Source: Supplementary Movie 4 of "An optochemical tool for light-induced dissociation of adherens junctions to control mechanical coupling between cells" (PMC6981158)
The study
The authors engineer two junction proteins so that an added small molecule (a dimerizer) can link them. Human A431 epidermoid carcinoma cells lacking α-catenin co-express E-cadherin with its cytosolic tail replaced by a Halo tag, and α-catenin with its β-catenin-binding N-terminal part replaced by a SNAP tag. One dimerizer is designed to be cut by near-UV light; another, Ha-BG, lacks the light-cleavable part.

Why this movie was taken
It is the control with photostable Ha-BG. Left panel, red: mCherry on the α-catenin construct. Right panel, green: GFP on the E-cadherin construct. Both show the same field in live fluorescence imaging. Ha-BG is added at the start (-09:00 h) and the whole field is lit with a short pulse of 350 nm light around 00:00 h. The printed clock runs from -09:00 to 06:00 h; the frame interval is not stated. Scale bar 20 µm.

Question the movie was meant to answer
Where are the two tagged proteins, and how do the cells and their contacts look, over time after Ha-BG is added and before and after the light pulse?

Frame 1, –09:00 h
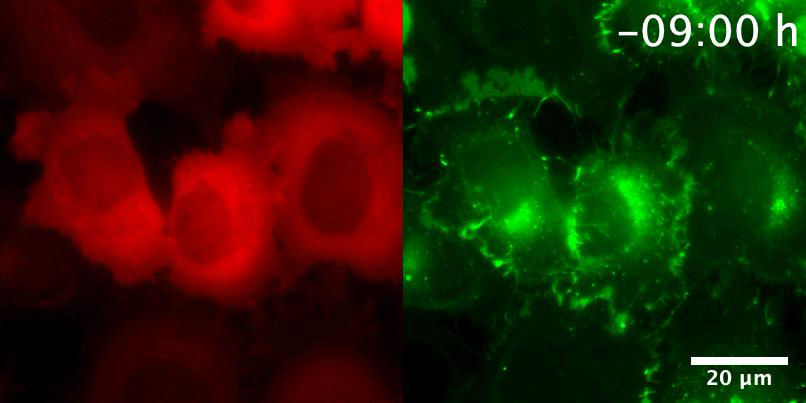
In an adherens junction, E-cadherin ectodomains on neighbouring cells bind each other, while the cadherin tail holds β-catenin, which in turn holds α-catenin, the link to actin. That link lets cadherins cluster and lets contacts bear tension. Here both ends of the chain have been cut: the E-cadherin has a Halo tag in place of its tail, and the α-catenin has a SNAP tag in place of its β-catenin-binding part. Ha-BG should bridge the tags covalently, testing whether this one connection is enough to rebuild junctions. Because it lacks the cleavable part, the light pulse should leave the bridge intact. A prompt loss of α-catenin from contacts would therefore point to the illumination itself, whereas slower changes could also be ordinary cell behaviour.

At the moment of addition the two proteins still look uncoupled. The α-catenin construct fills the cytoplasm, is dimmer over the nuclei and shows no enrichment at cell borders, as expected for a protein without a membrane anchor; its level varies widely between cells. The E-cadherin construct reaches the cell periphery but forms only broken, ragged patches and fine threads there, with puncta and a bright patch beside the nucleus, probably Golgi or endosomes. The cells have uneven edges with gaps between some of them, consistent with cadherin that can bind outside the cell but has little hold on actin.

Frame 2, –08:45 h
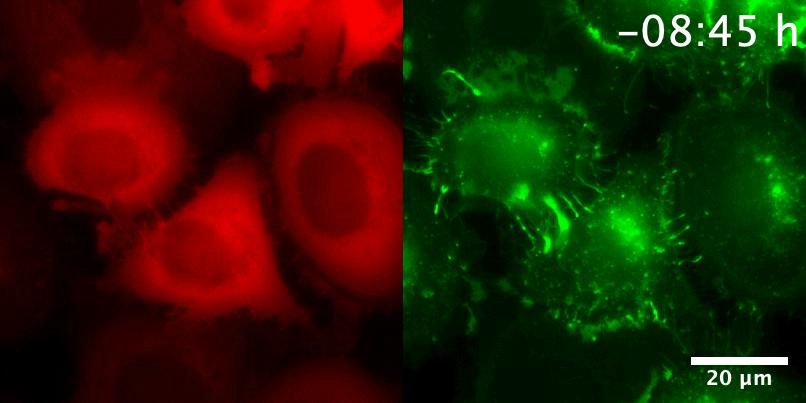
The cells reshape quickly while staying tethered to one another. Within 15 minutes, the left central cell has rounded into a smoother body, and the right central cell has been drawn from an oval into a triangle without becoming smaller. A dark gap now parts the right central cell from its right-hand neighbour, and a narrow oblique cleft lies between the two central cells. The E-cadherin construct now lies in short radial streaks along the facing edges, with a few thick bands between the two central cells, so some contacts probably hold as the edges move apart.

One explanation is that Ha-BG has already coupled some cadherin to α-catenin, letting actomyosin pull on small adhesions; radial streaks resemble the punctate, actin-pulled contacts of early junctions in other epithelial cells. But the α-catenin construct remains mostly cytoplasmic, with only faint strands across the gap between the central cells, which may simply be thin cytoplasm. Ordinary edge movement, or a response to adding the compound that leaves cadherin-rich fibres behind, would look similar. Lasting α-catenin enrichment at contacts would favour coupling.

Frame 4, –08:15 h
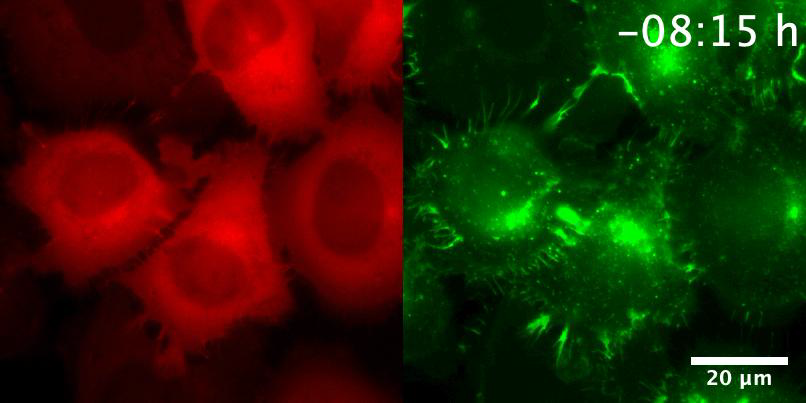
Ha-BG now appears to be coupling the two proteins, and the first sign is inside the cells. The α-catenin construct has gained a faint patch beside the nucleus in several cells, where the E-cadherin construct has its bright internal pool. That pool was already bright 30 minutes ago without an obvious α-catenin match, so bleed-through is unlikely. Small α-catenin spots also lie on a cadherin streak bordering the gap below the upper cell. Most α-catenin is still cytoplasmic, so coupling is probably only partial.

Contacts are not yet stable. The two central cells pressed together by –08:30, with a thick cadherin plaque between them, then parted again, leaving blocky cadherin clusters and a narrow cleft crossed by short radial bridges. The upper cell meanwhile spread toward them. The withdrawal described earlier was therefore one phase of back-and-forth movement, rather than lasting retraction. The bridges suggest adhesions holding against pull, but they could still be retraction fibres.

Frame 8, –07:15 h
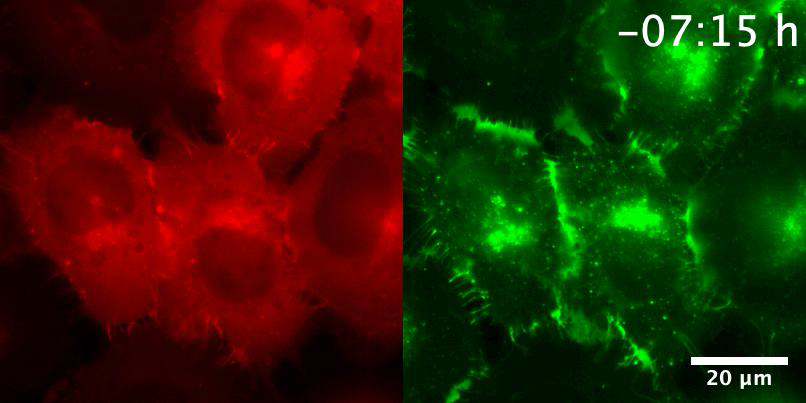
The coupled cadherin–α-catenin complexes are now probably building adhesions that hold. The cleft between the two central cells stayed open, crossed by short bridges, until –07:45. It closed by –07:30, and the E-cadherin construct then consolidated from ragged clusters into a nearly continuous band about 25 µm long. A second band formed against the right-hand neighbour over the same period. Bridges preceding closure favour early adhesions over mere retraction fibres, and the sequence resembles zippering in other epithelial cells, where actin-anchored clusters grow and merge.

The α-catenin construct now concentrates in spots and short segments along the central band and in spikes at cell edges, the contact enrichment that favours coupling. Overlapping cell edges could add some signal, but not easily such discrete spots. Its cytoplasmic signal has dimmed as the cells spread, perhaps through recruitment to membranes, though thinning or bleaching could contribute. Much remains cytoplasmic, and the outer edges are still comb-like, so junction assembly is incomplete.

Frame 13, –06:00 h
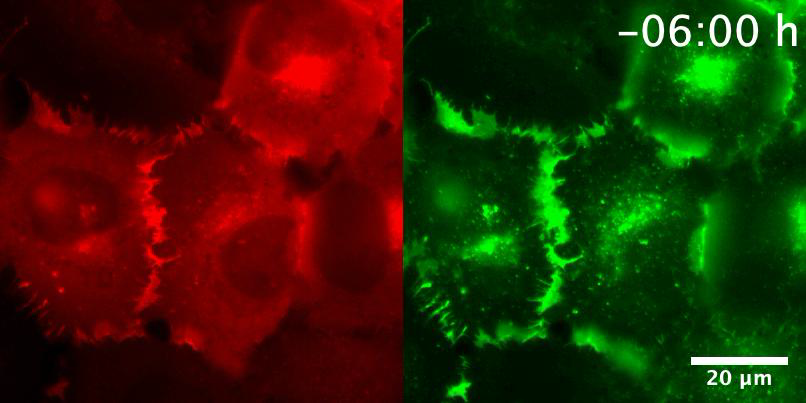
The two proteins now act as one complex at the central contact, and the junction is growing under tension. At –07:15 the α-catenin construct marked only spots and short segments there. By –06:45 it formed a chain of transverse spikes, and it now traces nearly the whole cadherin band, including a small loop in its lower half. Cytoplasmic α-catenin in the two central cells has dimmed further, which fits recruitment from that pool, though bleaching or cell flattening could add to it.

The band has broadened unevenly to several micrometres and stayed serrated, with spikes running into both cells. This probably means actin bundles pull on the coupled clusters from each side while overlapping membranes add breadth; a mature epithelial contact would be straighter and thinner. The upper cell has meanwhile spread down and formed a cadherin plaque against the right central cell. That cell's compact internal cadherin pool has loosened into puncta, perhaps supplying the surface. Holes persist at the corners where cells meet, so sealing is incomplete.

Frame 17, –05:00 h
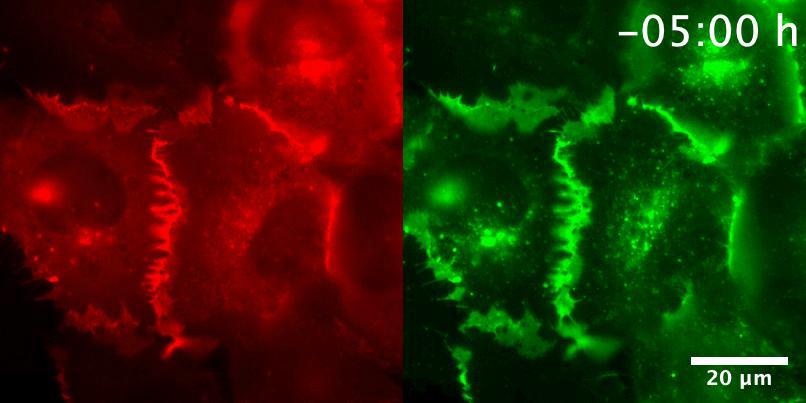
Coupled junctions are now maturing at several borders, not just the central one. α-Catenin, previously diffuse beside the right-hand neighbour, now forms a thin, fairly straight line along the cadherin there. Between the upper and right central cells, the broad cadherin plaque persisted until –05:15, then partly narrowed into a line shared by both proteins. The narrowing probably reflects actomyosin drawing overlapping membranes together through the new bridge, although retreat of one overlapping edge could look similar.

The central contact has lengthened to roughly 45 µm but keeps remodelling. It thinned by –05:45, spread into a lacy cadherin sheet in its lower half by –05:15, and is now a ladder of closely spaced transverse spikes carrying α-catenin. Its earlier broadening was therefore not steady growth; lamellar overlap and pulling by radial actin bundles probably alternate. The hole near the right-hand neighbour has closed, whereas the corner above the central contact opened and closed repeatedly. Broad sheets along the upper border suggest overlap without much tension there.

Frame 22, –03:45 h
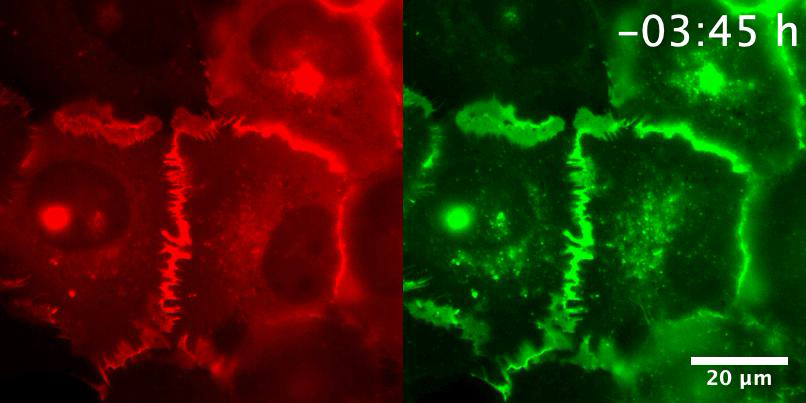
The junctions of the right central cell are joining into a nearly continuous belt on three sides. Its border with the upper cell has condensed into a band carrying both proteins. The right-hand contact has lengthened from about 18 to 27 µm, and the two now meet where a gap separated them until about –04:15. Coupled clusters probably spread along each border until neighbouring contacts merge at cell corners, as in other epithelia sealing three-cell junctions.

The lower border of the left central cell condensed in the same way: its broad cadherin sheet narrowed by –04:15 and joined the central contact by –04:00, although part has broadened again. The central contact stays serrated at a similar length, suggesting sustained pulling without straightening. The upper-left sheet remains broad, though α-catenin now lines it more clearly. The cell beyond looks dim for both proteins, so low expression there may limit its compaction.

In the left central cell, both proteins concentrate in a rounder, brighter body at the nucleus, perhaps an internalised or secretory store. Corner gaps persist.

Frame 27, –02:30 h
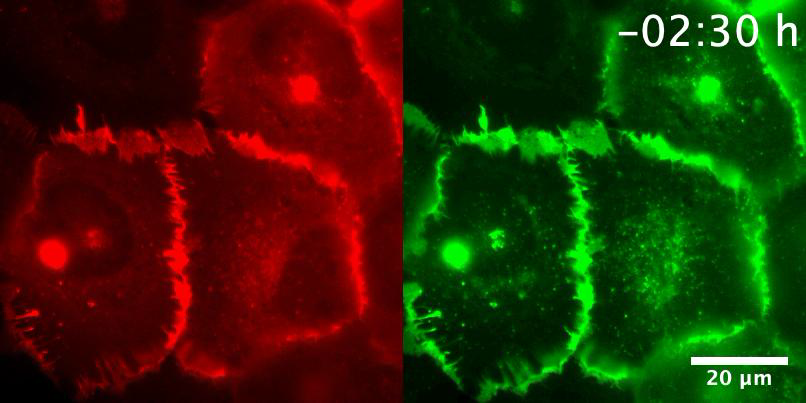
The right central cell is extending its coupled junctions onto its lower side, the one border its belt lacked. Ragged patches there condensed by –02:45 into a curved band meeting the base of the central contact, and both proteins now trace much of the border with the lower cell. α-Catenin is also clearer along the left central cell's outer side, and its cytoplasmic signal has dimmed in the upper cell, consistent with continued recruitment, though bleaching remains possible.

Corners are the weak points. The join I described at the right-hand corner was transient: it parted by –03:30 and has only partly re-formed, while a gap also opened between the upper-cell band and the upper sheets. Pull from both borders probably strains these vertices. The central contact remains serrated, and the upper sheets stay broad despite linking across its top, so compaction is still uneven. The upper cell's scattered internal cadherin has gathered into a rounder body, also carrying α-catenin, perhaps through shared trafficking.

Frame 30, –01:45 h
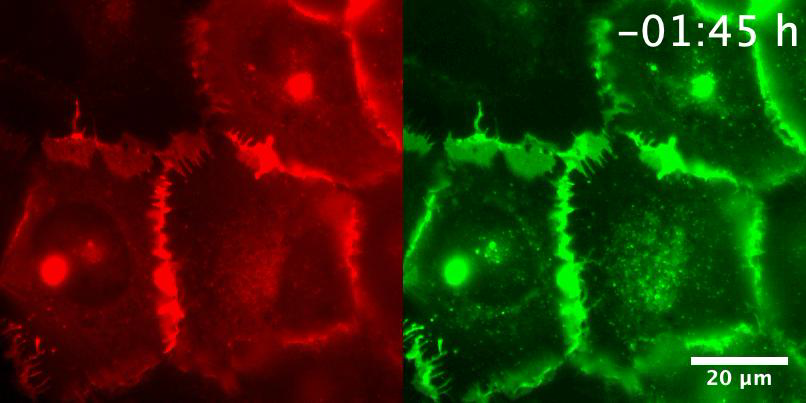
Junction tension is being redistributed around the two central cells: some borders straighten while coupled complexes pile up into thick local plaques. The left central cell's outer border pulled from a scalloped edge into a nearly straight line by –02:15 and held it, probably as actomyosin took up slack. The central contact lost its lower curve, and by –02:00 complexes gathered in a knot in its lower half, which has grown rounder. The upper-cell band likewise thinned toward the right corner while thickening into a spiky plaque at its other end. Both proteins mark these changes, so the clusters probably flow or coalesce as coupled units.

Along the upper border, smooth lobes still extend over the left central cell beneath a sharper line, suggesting persistent lamellar overlap. The sheet beside them split into radial spikes, perhaps as actin engaged. The gap to the upper-cell band persists.

Assembly remains reversible: the curved band under the right central cell was crisp until –02:00 but is now diffuse, although local defocus could contribute.

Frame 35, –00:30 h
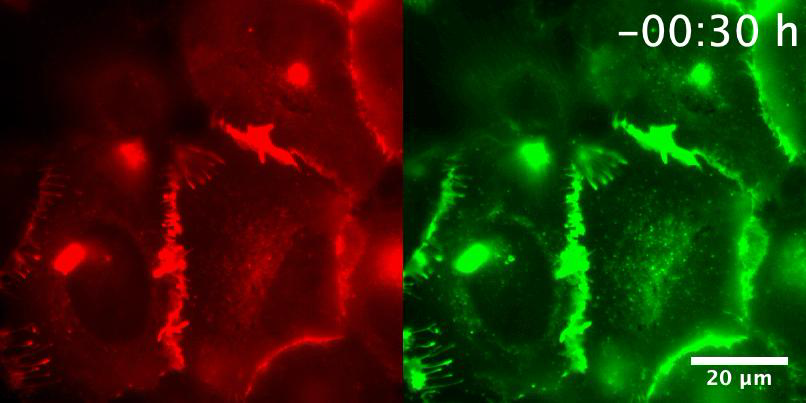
The dim cell above the left central cell is probably rounding up, drawing in the contacts it makes with its neighbours at this level. Its two lobes over the left central cell merged by –01:15, then shrank over half an hour into a compact cap rich in both proteins, now a rounded clump. Its border with the upper cell broke into parallel streaks by –01:00 and has faded. The spikes at the top of the central contact lengthened, then shortened, like fibres stretched and released. A faint, out-of-focus round body where it lay fits mitotic rounding, though detachment or death is possible, and contacts higher on the cell would be out of view. This precedes the pulse, so the pulse cannot be the cause.

Elsewhere junctions persist. The right-hand contact has partly split into a narrow closed loop rimmed by both proteins, perhaps where the neighbour starts to bulge against it. The band under the right central cell has re-sharpened into an arc bowed into that cell, so its blurring was not lasting disassembly. The left outer border is comb-like again, suggesting renewed radial pull. The central knot dispersed, but another cluster formed higher up.

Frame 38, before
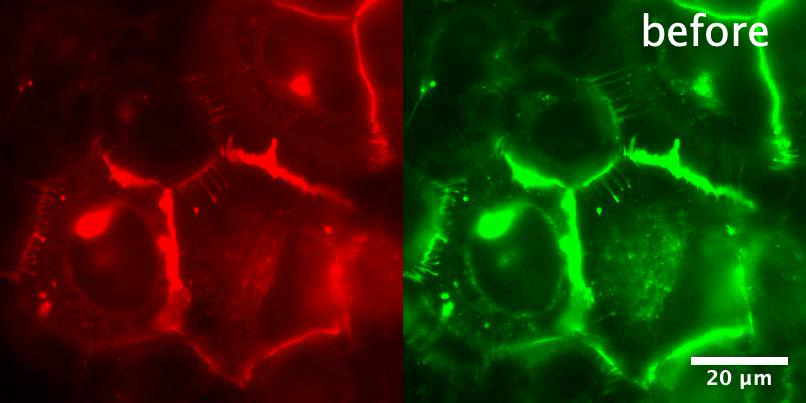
The coupled junctions now look like a polygonal epithelial network under tension, and this state precedes the light pulse. Up to 00:00 the central contact stayed serrated, the clump left by the rounded cell forked, its neighbouring spikes spread into a small sheet, and the right-hand contact tightened into a narrow ring, then broadened into a mottled patch. Then, across a step of unknown length, the central contact became smooth and nearly straight, joining two borders of the rounded cell at a three-way vertex. Below the right central cell, two bands now meet at a sharp corner. α-Catenin follows cadherin throughout.

Real maturation is plausible, but the crisper nuclear outline and rounded cell suggest a higher focal plane, which could reveal taut junctions above spiky basal ones. Part of the smoothing may therefore be optical.

The rounded cell is now sharp, about 24 µm across and attached, with fine fibres on its free side. α-Catenin is excluded from a round, nucleus-like area, and a compact patch lies beside it, so the cell probably has an interphase nucleus again and is respreading, perhaps as one daughter of a division. No chromosomes are labelled and no furrow was seen. The right-hand upper corner remains open.

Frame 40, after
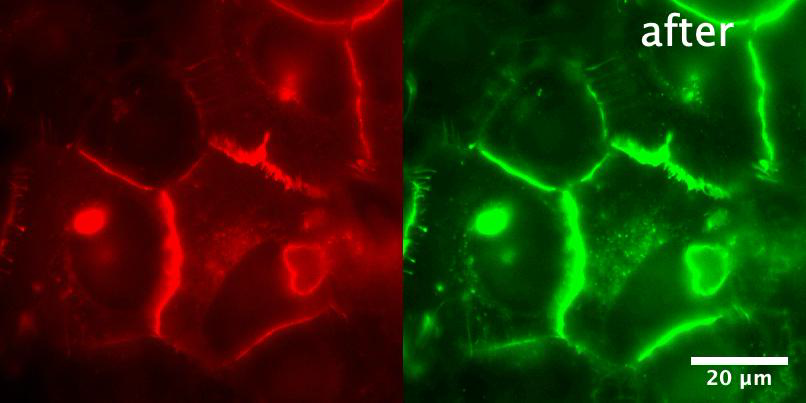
The coupled junctions hold across the light pulse, as expected if photostable Ha-BG still bridges the two proteins. α-Catenin continues to trace cadherin along the central contact, the upper-cell band, the border beyond it and the arc below the right central cell: at cadherin-rich sites it is about 1.8 times as bright as just beside them, against 1.9 before. In the paper's companion movie with the photocleavable dimerizer (Supplementary Movie 3), this ratio falls from about 1.5 to 1.0 in the first image after the pulse and α-catenin turns cytoplasmic, so comparable uncoupling would have shown here. Illumination alone has therefore not dissolved adhesion; the unknown delay means slower effects remain possible.

Remodelling continues locally. The thick clump between the left central and rounded cells has become a thin, straight line, as expected if that cell is spreading. The upper-cell band is frayed toward its right end, and the lower border's left arm has faded. The right-hand contact has changed most: its diffuse line is replaced by a closed loop, 8–10 µm across, rimmed by both proteins. A narrower loop lay in this contact before the pulse, so light need not be the cause. It may be junction wrapped around a neighbour's protrusion, or an internalised vacuole. A focus change could contribute to these local differences.

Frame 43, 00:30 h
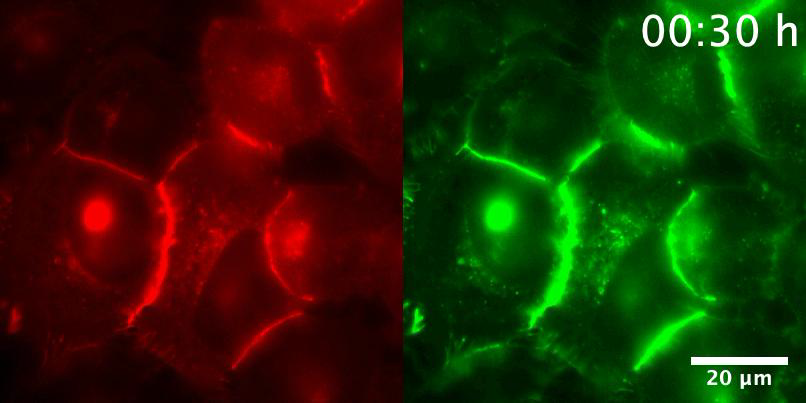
The upper cell is probably rounding up for division, pulling its junctions in while the coupled network around it holds. Its band with the right central cell was a spiky plaque about 26 µm long; it smoothed by 00:15, then shrank to an arc of about 11 µm by 00:30. The corner beside the right-hand neighbour nearly closed at 00:00, then tore into a wide gap crossed only by fine threads. The cell's compact internal pool scattered into puncta, as Golgi does in mitosis, and its α-catenin haze rose. That haze could mean uncoupling, but cadherin haze rises too, so cell thickening is likelier. Light stress in this one cell cannot be excluded.

Elsewhere both proteins still share the central contact, whose lower end swung outward, and the borders of the earlier rounded cell, supporting a photostable bridge.

The right-hand loop opened by 00:00 into a smooth arc bowed into the right central cell, so it was more likely the tip of a bulging neighbour than an internalised vacuole.

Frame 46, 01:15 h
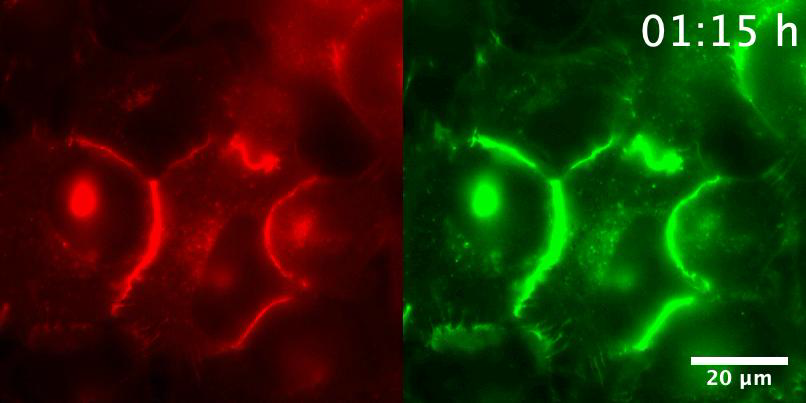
The coupled junctions are outlasting the rounding of the upper cell, so the Ha-BG bridge still holds more than an hour after the pulse. That cell became an out-of-focus haze by 00:45, and its band with the right central cell blurred to a spot. By 01:15 a kinked plaque rich in both proteins, still about 11 µm long, had reappeared there. The junction had probably moved out of focus rather than dissolved; the crumpling suggests slack membrane as the cell shrinks or changes height. Shared α-catenin argues against uncoupling behind the earlier haze, but division itself has not been seen.

The earlier rounded cell lost its crisp outline by 00:45, perhaps respreading, though focus could contribute; its two lower borders persist. The central contact roughened at 01:00, then its upper half smoothed while its lower end stayed frayed. The lower-left border broke from it into a separate cadherin patch, whereas the right-hand arc's upper end lengthened about 5 µm toward the open corner. Both fit local tension shifts rather than light-triggered loss.

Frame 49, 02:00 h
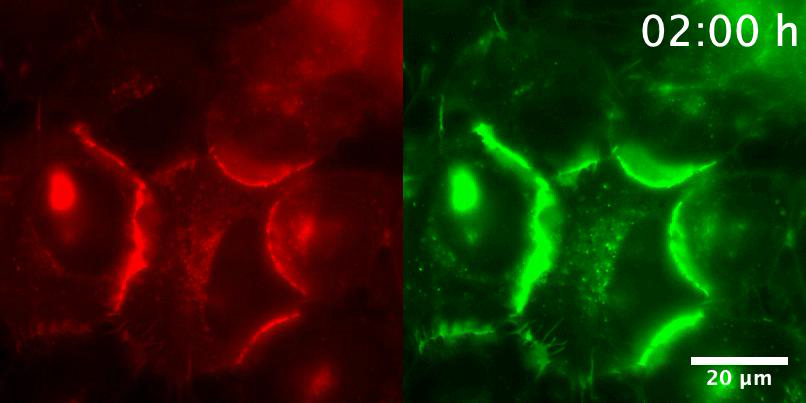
The rounded upper cell has very probably divided, and the daughter beside the right central cell is respreading and rebuilding its contact. By 01:30 to 01:45 the hazy body was notched on both sides, with one lobe against the right central cell and another beyond it, as in cytokinesis. A spot, then by 02:00 a thin cadherin line, lies across the waist; chromosomes and a contractile ring are not labelled. Meanwhile the kinked plaque unfolded by 01:30 into a smooth cup, then widened into an arc of about 21 µm by 02:00, growing toward the right-hand neighbour as cell body filled much of the open corner. This supports slack, retained junction membrane rather than lost adhesion. α-Catenin sharpens along the arc's leading rim, while cadherin fills a wider zone behind it, suggesting an overlapping or sloped contact still being compacted.

The central contact broadened into lobes by 02:00, with α-catenin following a narrower, kinked line, consistent with renewed lamellar overlap. The lower-left patch condensed into a comb-like line, while the band right of the upper vertex shortened and parted from it. The right-hand arc's earlier upward extension has largely receded. Two hours after the pulse, both proteins still share the main contacts, supporting an intact bridge.

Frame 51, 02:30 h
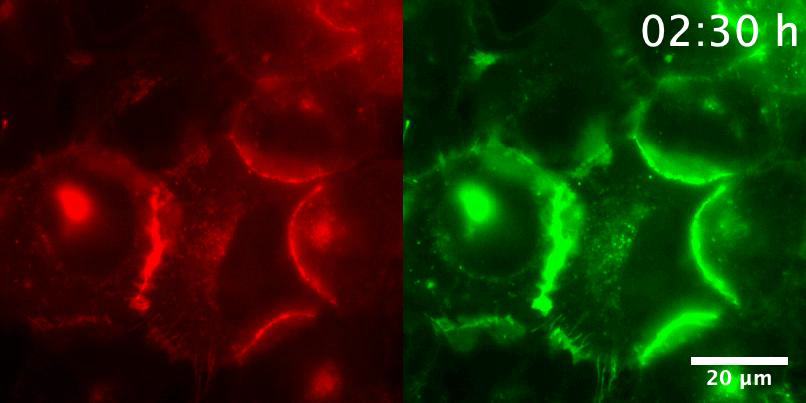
The two probable daughters of the upper cell are forming a junction with each other, the right-hand cells are sealing their shared corner, and the left central cell's upper border loosens. At 02:15 a bright spot carrying both proteins sat at one end of the thin line between the daughters, perhaps near the remnant of the cytokinetic bridge. By 02:30 the line is a curved border marked by both proteins, and the nearer daughter has a full oval outline with a compact internal patch. The corner gap meanwhile shrank from roughly 8 to 2 µm, as the upper and right-hand arcs grew toward each other. Continued respreading probably lets coupled clusters zip along newly touching membranes.

At 02:15 the left central cell's upper border was still a straight line and the central contact smooth. By 02:30 a broad, fringed sheet had replaced that line, and the contact was serrated, with a knot at its lower end. Lamellar overlap and renewed radial actin pull fit this, although a lower focal plane could reveal similar basal structures. α-Catenin spreads with cadherin in the sheet and still marks the contact, so this looks like junction remodelling rather than bridge cleavage.

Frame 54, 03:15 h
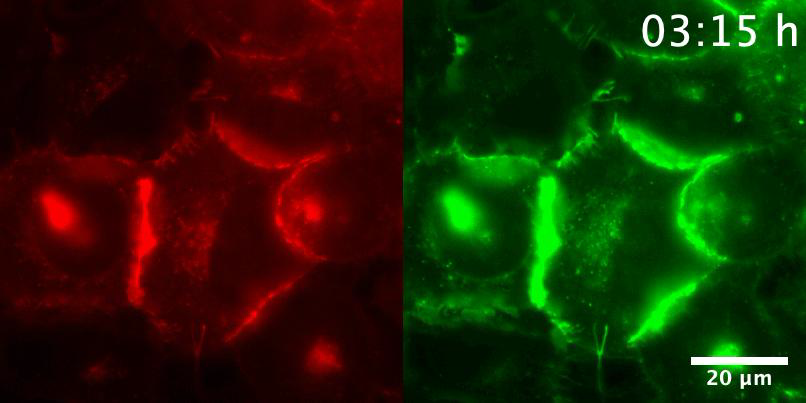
The right central cell is sealing its right-hand corners, completing much of its coupled junction belt. The upper and right-hand arcs joined by about 03:00 and now share a vertex. At the lower right, the bowed arc straightened between 03:00 and 03:15 as a thin bridge carrying both proteins reached the right-hand contact. Zippering along newly touching membranes probably closed these gaps, and tension between the new anchor points then pulled the border straight.

The central contact has compacted from a serrated band into a smooth bar about 27 µm long, absorbing the knot at its lower end. The left central cell's fringed upper sheet regained a sharp edge, so its loosening was transient. A focus shift may add to this smoothing, but the short border right of the upper vertex still shows radial spikes.

Compaction remains uneven: the lower-left line broadened again, with fainter α-catenin, while the right-hand arc became scalloped. Over three hours after the pulse, continued sealing with shared α-catenin fits an intact bridge.

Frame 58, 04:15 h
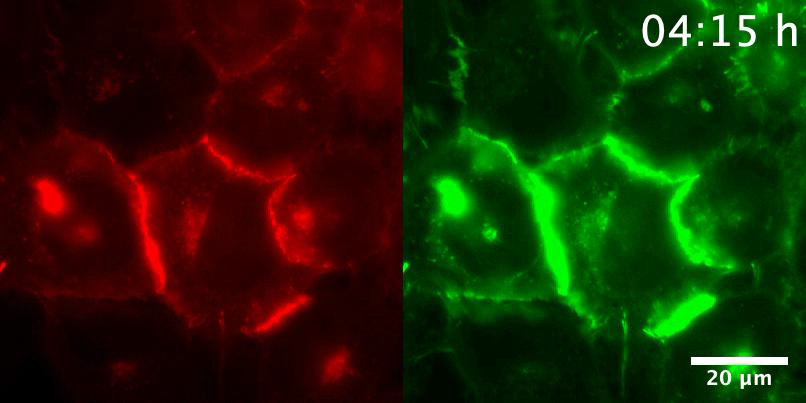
The coupled network is closing its last upper gaps while tension tears it open at the lower right. The upper end of the central contact joined the left central cell's upper border by 03:45. The spiky border beyond it blurred, then became a thin line reaching the upper cell's arc by 04:15. A beaded border carrying both proteins now also runs up between the upper cell and the earlier rounded cell, where fibres crossed a hole. Respreading probably brought these membranes together, letting clusters zip along them.

The lower-right seal I described was transient: its bridge was gone by 03:30. The border then shortened to a thick bar of about 15 µm, probably recoiling and packing complexes more densely.

The central contact tilted without lengthening much, and the lower-left border narrowed to a nearly straight line, suggesting redistributed tension. α-Catenin follows cadherin throughout, so the lost corner reflects local mechanics rather than cleavage of the bridge.

